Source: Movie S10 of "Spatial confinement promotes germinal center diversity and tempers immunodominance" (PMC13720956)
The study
GCs are clusters of motile, proliferating B cells within lymphoid follicles. The authors use mice lacking parts of the Gα13 signalling pathway, which is implicated in confining GC B cells, to ask what spatial confinement does in the antibody response.

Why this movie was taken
It is one of several live recordings comparing Arhgef1+/- controls with Arhgef1-/- mice (Arhgef1 acts downstream of Gα13). This one is Arhgef1-/-: an explanted popliteal lymph node from an immunized mouse, with tamoxifen-induced Aicda-CreERT2 switching on the Confetti reporter in GC B cells. RFP is red, YFP green, GFP cyan, CFP blue; second harmonic signal is also blue. Macrophages autofluoresce in several channels. White dashed lines mark the initial GC regions. Gray spheres with trailing lines (past 350 s) mark tracked RFP+ cells outside or near GC borders, with low-displacement cells filtered out; yellow marks tracks the authors classified separately. Two-photon 60 µm stack, every 35 s for about 117 min; clock in min:sec; scale bar 50 µm.

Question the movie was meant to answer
How do labelled cells outside or near the GC borders move over about two hours, and where do they go relative to the GCs?

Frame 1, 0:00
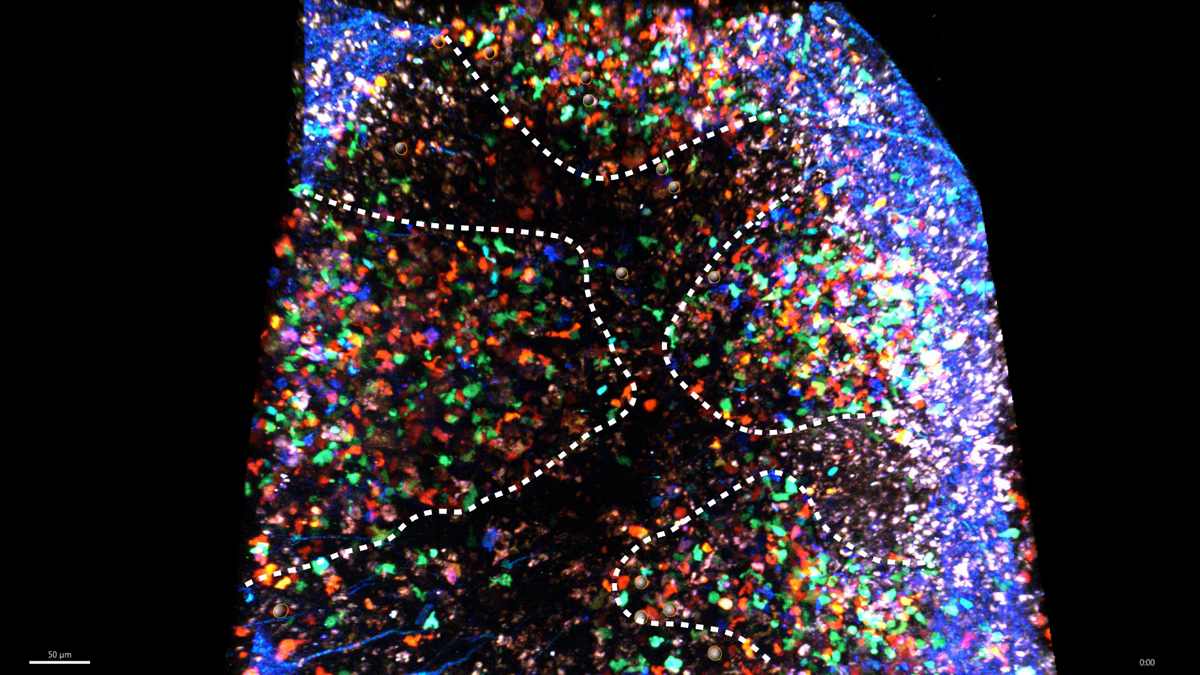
Germinal centers are where antigen-activated B cells proliferate, mutate their antibody genes and compete for T-cell help while crawling continuously. In other work, S1PR2 on these cells senses S1P, thought to be more abundant toward the follicle's outer region, and signals through Gα13 and Arhgef1 to RhoA. This restrains migration and holds the cells near the follicle center. Without Arhgef1 that restraint should be weak, so the movie asks whether labelled cells cross GC borders and where they then go.

At the start, the B cells still form recognizable GCs: four outlined regions are densely packed with Confetti-labelled cells, separated by sparsely labelled tissue that probably holds mostly Cre-negative naive B cells. Neighbouring cells carry different reporters, so many separately recombined lineages are intermingled and no single color dominates a GC. Confinement looks incomplete, because individual RFP+, YFP+ and GFP+ cells lie in the corridors between GCs, and several tracked RFP+ cells sit there or beside a border. Some could be memory B cells or plasmablasts that retain the label, and one frame cannot show which way any are heading. Second harmonic signal marks the collagen-rich tissue at the node's edge, where many of the bright multichannel bodies are probably autofluorescent macrophages rather than GC B cells.

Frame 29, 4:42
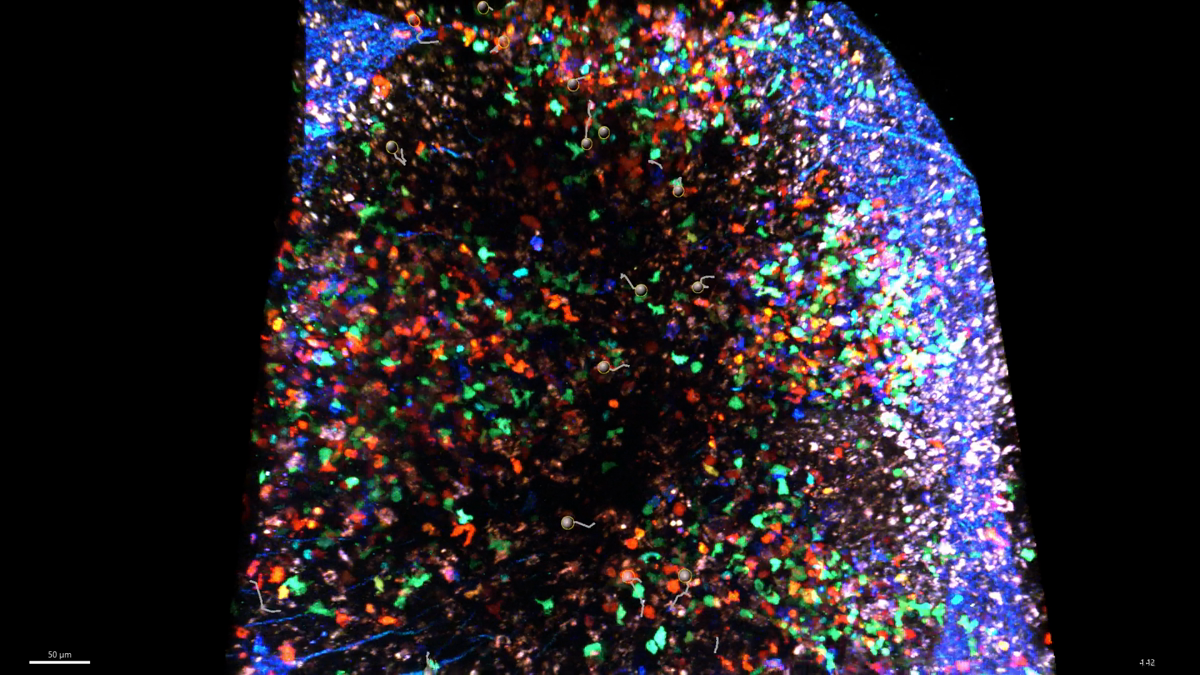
Tracked RFP+ cells are actively crawling, but they share no direction yet. Most tails cover roughly 15 to 40 µm in 4.7 min, around 3 to 8 µm/min, within the range for amoeboid B-cell motility, while the collagen at the node's edge barely shifts, so tissue drift cannot account for them.

At the upper GC, one cell travels from the interior toward the border without clearly crossing it. In the corridor, a cell starting at the right GC's edge moves away from that GC, and another crawls to the left GC's margin, apparently just inside its initial outline. Near the lower GC, one cell moves farther away while another moves inward.

This mix fits a border that cells can approach from either side, probably because weakened Gα13–Arhgef1–RhoA signalling removes a brake. Unbiased wandering could look the same, and without controls the genotype's effect is untested. The GCs remain dense clusters, so no bulk dispersal has occurred.

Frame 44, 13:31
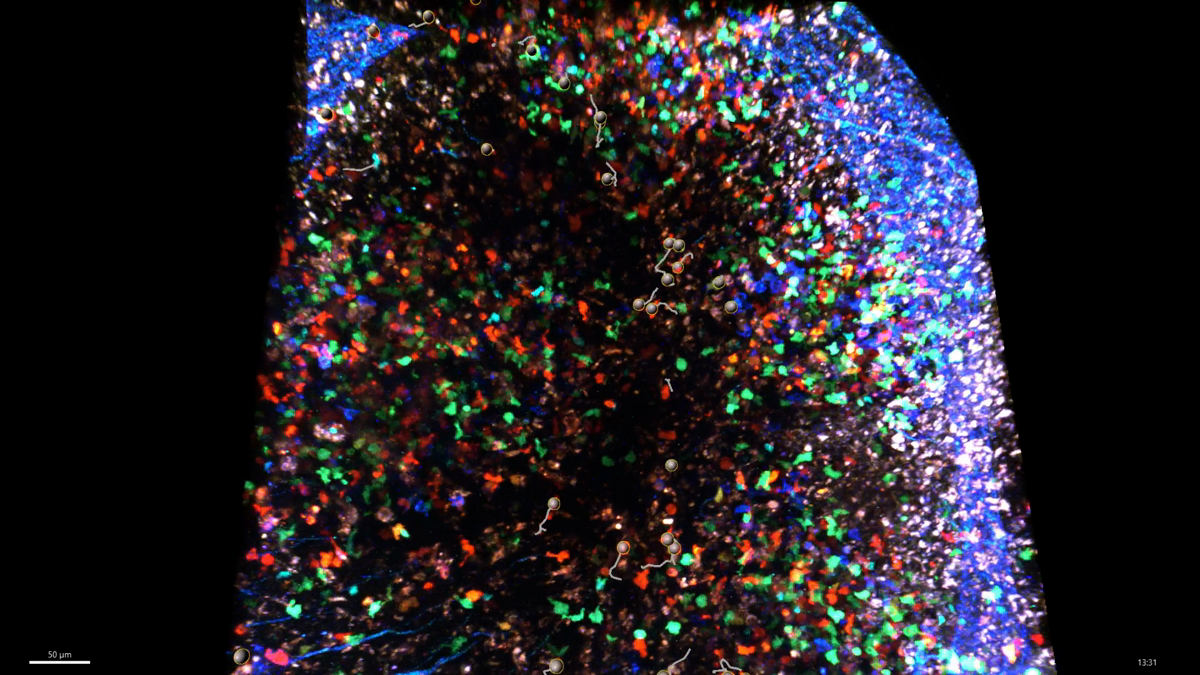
Tracked RFP+ cells are now exploring the tissue between GCs, with frequent turns and no common heading. Six occupy the corridor between the upper and right GCs, where some move toward the upper GC while others move toward the left one; two more lie inside the right GC's initial outline. More markers here means more tracks in view, not necessarily more cells arriving.

Cells pass borders in both directions. The cell that had reached the left GC's margin ends about 25 µm inside its initial outline, so a corridor cell has moved into GC territory, although its depth is not shown. The cell travelling outward through the upper GC covers about 35 µm more and reaches that GC's border. The cell that had been leaving the lower GC crawls roughly 25 µm farther, then turns and climbs a similar distance. Along the lower GC's edge, one cell travels toward the GC's interior as a neighbour heads up and outward.

Such traffic fits weakened Gα13–RhoA restraint at the border, although turning could simply reflect random walking along stroma, perhaps biased by CXCL13. No tracked cell yet clearly completes a GC-to-GC transfer. The GCs remain dense and the corridor sparse, so residual attraction or retention probably still holds most cells.

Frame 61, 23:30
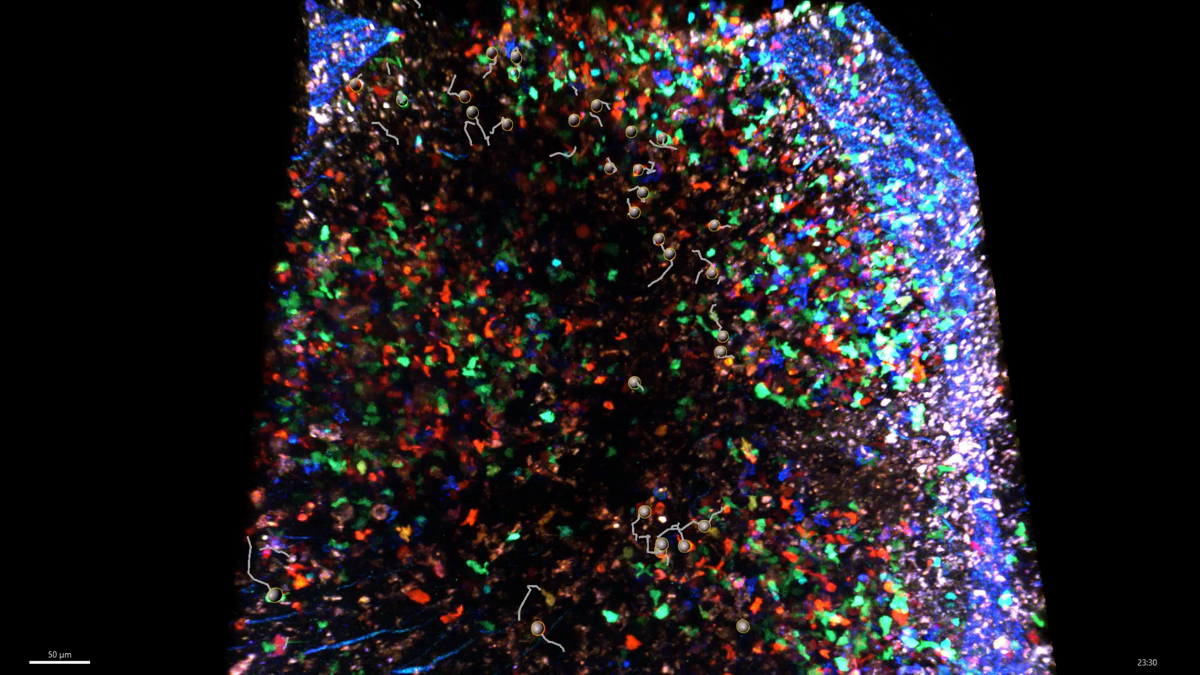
Tracked RFP+ cells keep crawling around the GC borders, but much of their path is spent on turns and detours rather than direct passage between GCs. In the corridor, the cell that had been heading toward the left GC makes a U-turn and travels about 50 µm back up and toward the right GC, so that apparent approach did not become entry. Another corridor cell does reach the right GC's initial border, while a neighbour already about 30 µm inside that outline crawls some 25 µm down within it. Just outside the upper GC, two tracked cells move from its border to roughly 20 to 35 µm beyond it.

Beside the lower GC, a small group of cells lingers. One moves about 40 µm along its inner edge at around 8 µm/min before its track ends, while another climbs outward by some 20 µm.

These cells have working motility but weak directional commitment, and they cross the initial outlines readily. Loss of Arhgef1 probably lowers RhoA-dependent restraint, while chemokine cues such as CXCL13 may leave cells wandering within the follicle; random walking still explains the paths equally well. The GCs stay dense, and no tracked cell yet clearly completes a transfer between them.

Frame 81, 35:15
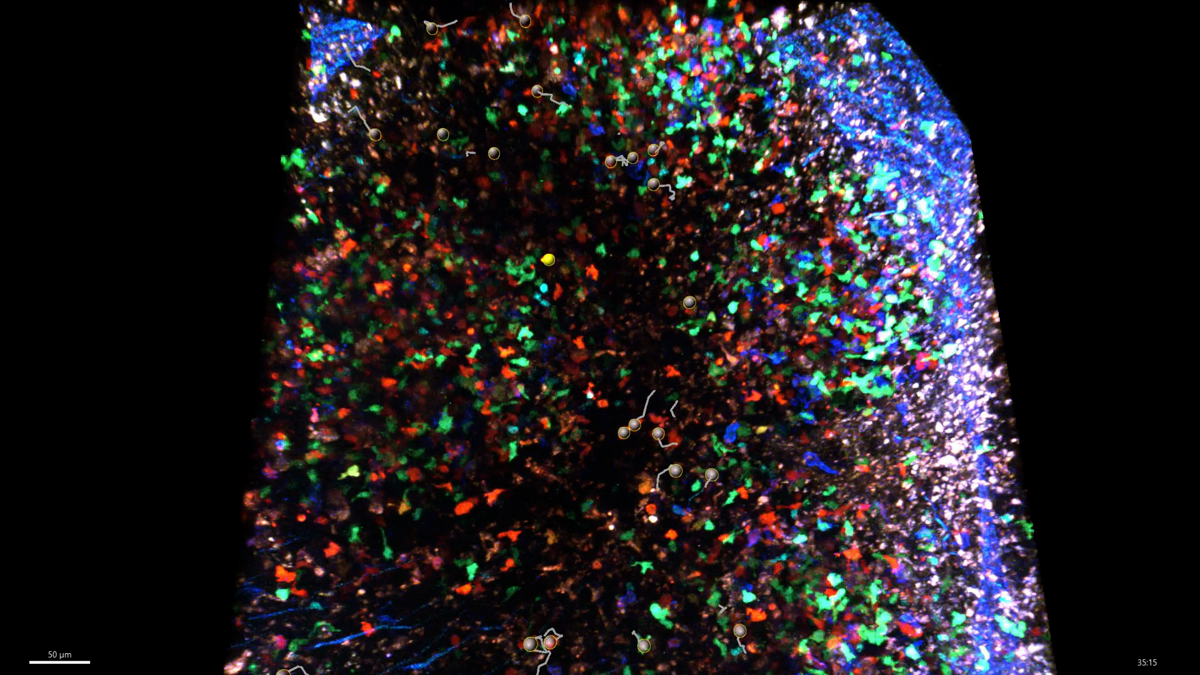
Tracked RFP+ cells now pass each other in the narrow gap between the left and right GCs. One leaves the right GC's margin and crosses down to the left GC's side, about 70 µm in 8 min at roughly 10 µm/min, ending some 15 µm short of the left GC's lower border. A second starts at the left GC's tip, moves toward the right GC, then turns down the corridor. Meanwhile a cell from the group lingering at the lower GC's margin climbs about 45 µm away, and the cell that made the U-turn probably climbs another 55 to 60 µm, to within about 20 µm of the upper GC. The cell at the right GC's border goes about 15 µm inside its outline before its track ends.

These opposing paths rule out bulk tissue flow, and a single gradient steering all the cells one way is unlikely. The runs are straighter than the earlier detours, and one nearly bridges two GCs. Weakened RhoA restraint could permit such excursions, as could persistent random walking. Near the upper GC several cells still loop locally.

The first of the tracks the authors scored as crossing between GCs now appears, about 20 µm inside the left GC, but it has barely moved. The GCs remain dense, so many labelled cells are still retained or attracted there.

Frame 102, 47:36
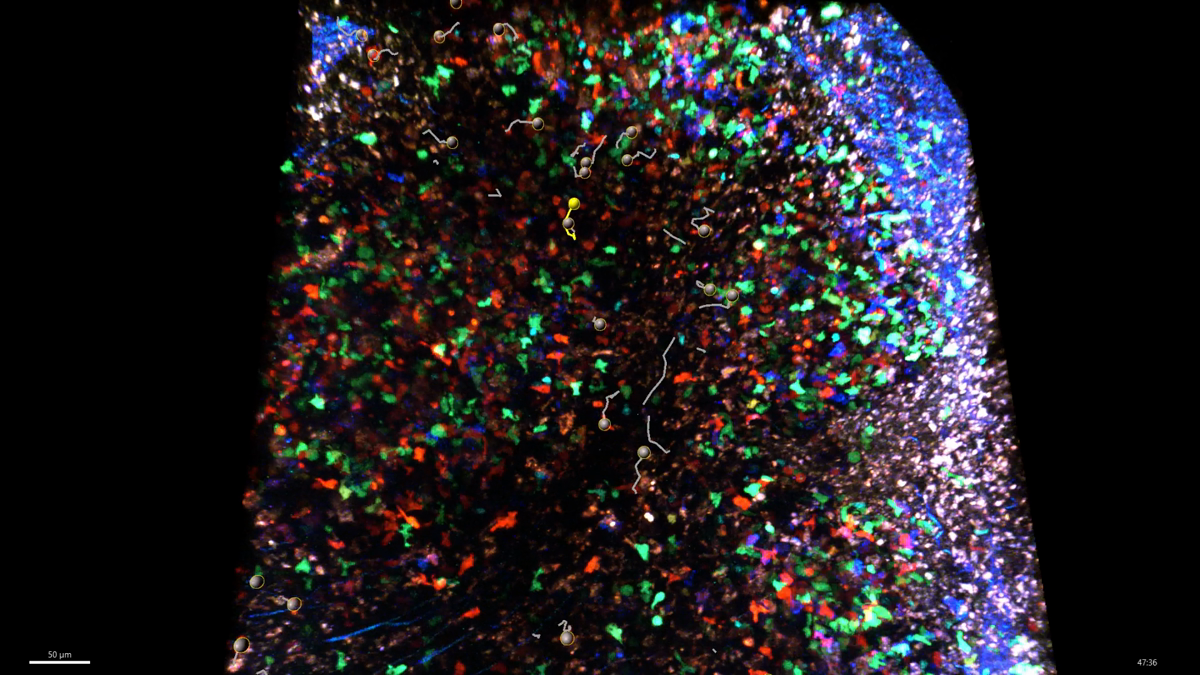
Tracked RFP+ cells now move mainly up through the corridor, and several pass into the right GC. The fast cell that had stopped near the left GC's lower border probably turns back: a cell lingering there makes a fairly straight run of about 75 to 80 µm at about 11 µm/min and reaches the right GC's border, or just inside it, before its track ends. If it is one cell, it crossed the gap and returned without joining the left GC. Two others start at the right GC's margin and go about 25 to 30 µm inside its initial outline, though depth within the stack is unresolved. Another climbs from near the lower GC into the corridor, while a third loops there.

The scored crossing cell leaves the left GC. It travels from about 20 µm inside the initial outline to about 25 µm outside it, hesitating on the way, and ends roughly 50 µm closer to the upper GC without reaching it.

This lingering followed by bursts suggests intact motility with weak border restraint, consistent with low RhoA signalling. Attraction by the neighbouring GC is possible, but persistent random walking remains sufficient. The GCs stay dense.

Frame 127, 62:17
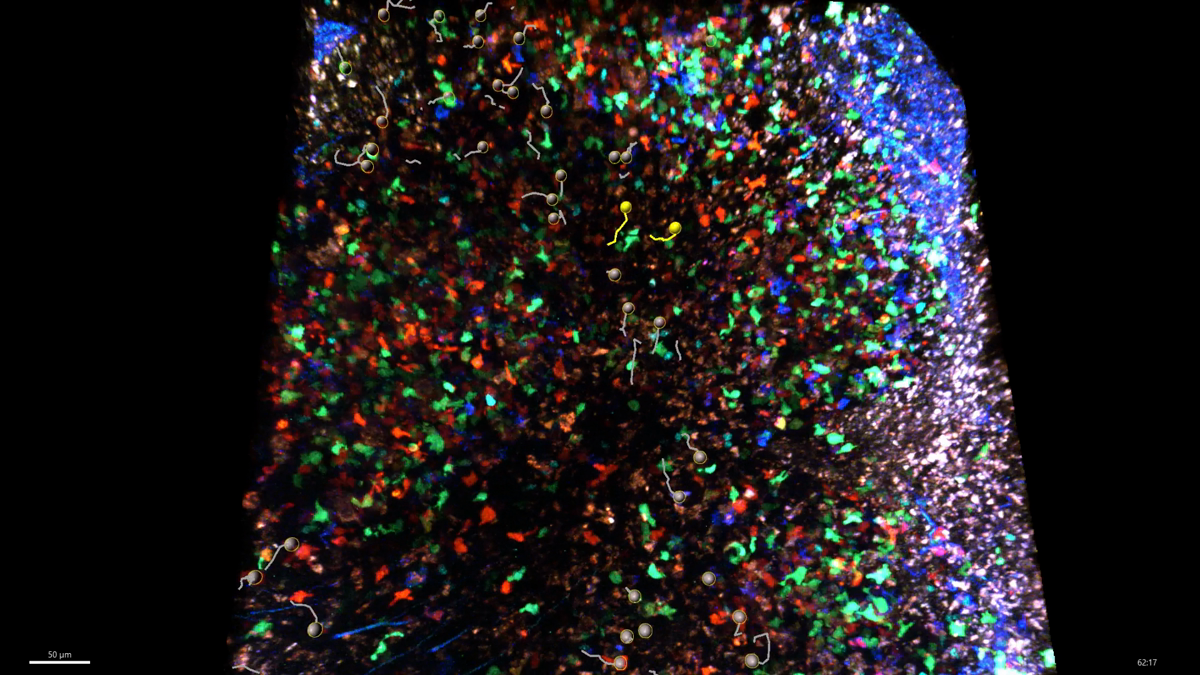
Tracked RFP+ cells now leave the left GC and spread into the corridor. The scored crossing cell, which had seemed headed for the upper GC, turns and moves toward the right GC. It covers about 40 µm in its first 5 min, then slows to roughly 4 to 5 µm/min and finishes in mid-corridor, still some 35 to 45 µm short of the right GC. A second such cell starts on the left GC's border and climbs out about 60 µm, ending closer to the upper GC than to the right one. Neither has yet reached another GC.

Other cells do not share this course. One climbs some 35 to 40 µm from the left GC's tip before its track ends, another travels about 35 µm across the corridor toward the left GC, and two nearer the lower GC linger, then drift down toward it.

Weak Gα13–RhoA restraint could let cells leave one GC, and the neighbours' chemokines may then draw some in, but persistent wandering over so short a gap could produce the same paths. The GCs stay dense, so leaving still involves a minority.

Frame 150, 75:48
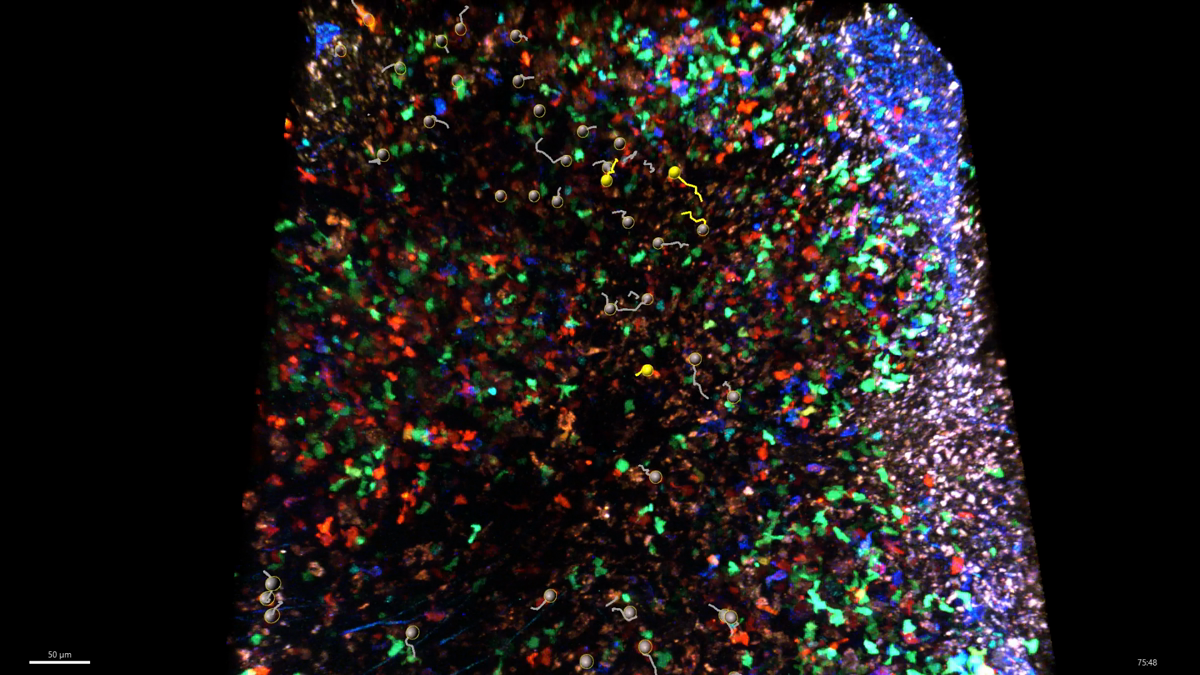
The two scored crossing cells traverse the corridor from the left GC's side, but the leader changes destination before reaching the right GC. It covers nearly 30 µm in about 2 min, stalls for roughly 6 min in the space between the upper and right GCs, 30 µm or more from either, then turns and climbs about 35 µm to within about 10 µm of the upper GC's border. The second follows its route, continues down toward the right GC and loses its track about 15 to 30 µm short of it. Tissue on the right GC's side has slowly shifted toward the left GC, so these distances to the initial outline are approximate. An ordinary tracked cell crawls nearly 40 µm back across the corridor toward the left GC.

Weak Gα13–RhoA restraint may allow these crossings. Two cells taking nearly the same path and then diverging suggests that neither GC attracts strongly across the gap, or that individual cells differ in responsiveness; wandering remains sufficient.

Two more scored cells appear. One starts about 13 µm inside the upper GC and moves down to its border. The other, newly tracked in the narrow gap beside the left GC's tip, has advanced only about 10 µm toward the right GC. The GCs stay dense.

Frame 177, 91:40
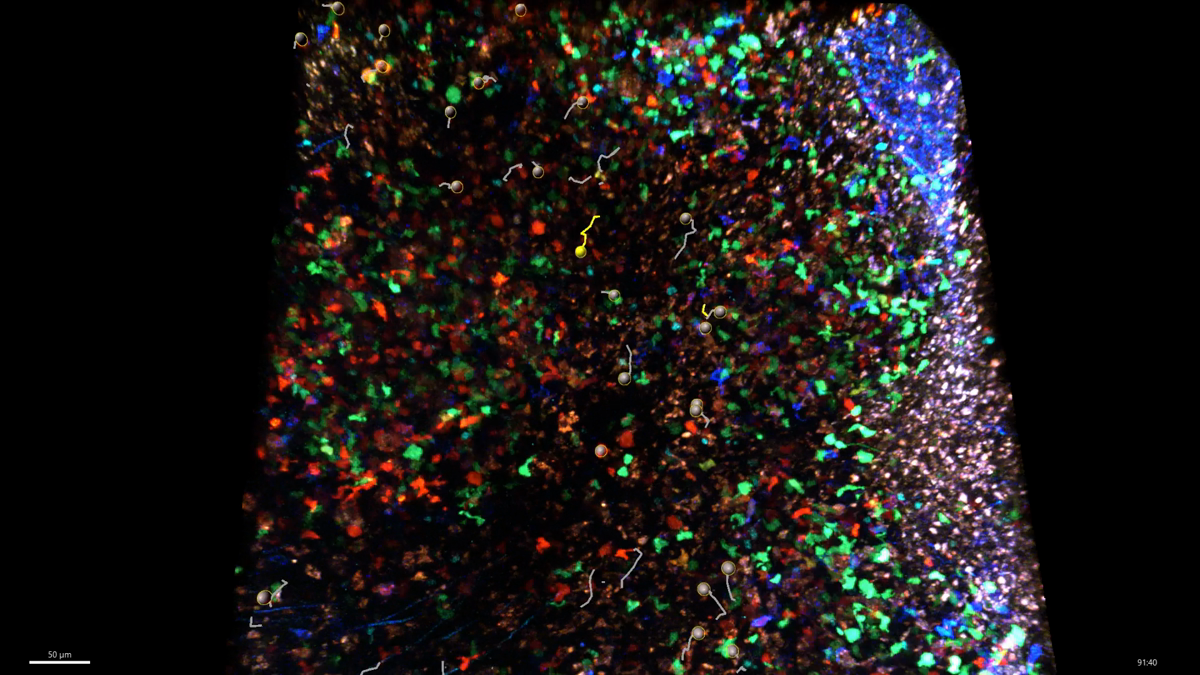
Two scored crossing cells now bridge GCs along different routes. The one beside the left GC's tip crosses the narrow gap, about 70 µm in some 12 min with a brief pause, and ends about 10 µm inside the right GC's initial outline, still crawling at roughly 5 µm/min. Allowing for tissue drift it would be deeper still, so this is the clearest passage from one GC into another so far, although depth within the stack is unresolved. Meanwhile the cell that left the upper GC hesitates near that GC's border for several minutes, then moves about 45 to 50 µm down to the left GC's edge at around 6 µm/min. The cell that had turned away from the right GC loses its track within about one cell diameter of the upper GC's border, so it has effectively travelled from the left GC to the upper one.

Ordinary tracked cells remain divided: one climbs about 35 µm near the right GC, while another descends roughly 30 µm beside the left GC's tip and several climb near the lower GC.

Movement left to right, left to upper and upper to left argues against a single pull. Local chemokine attraction acting on weakly restrained cells fits, but selected persistent walks could look alike. Most labelled cells remain clustered.

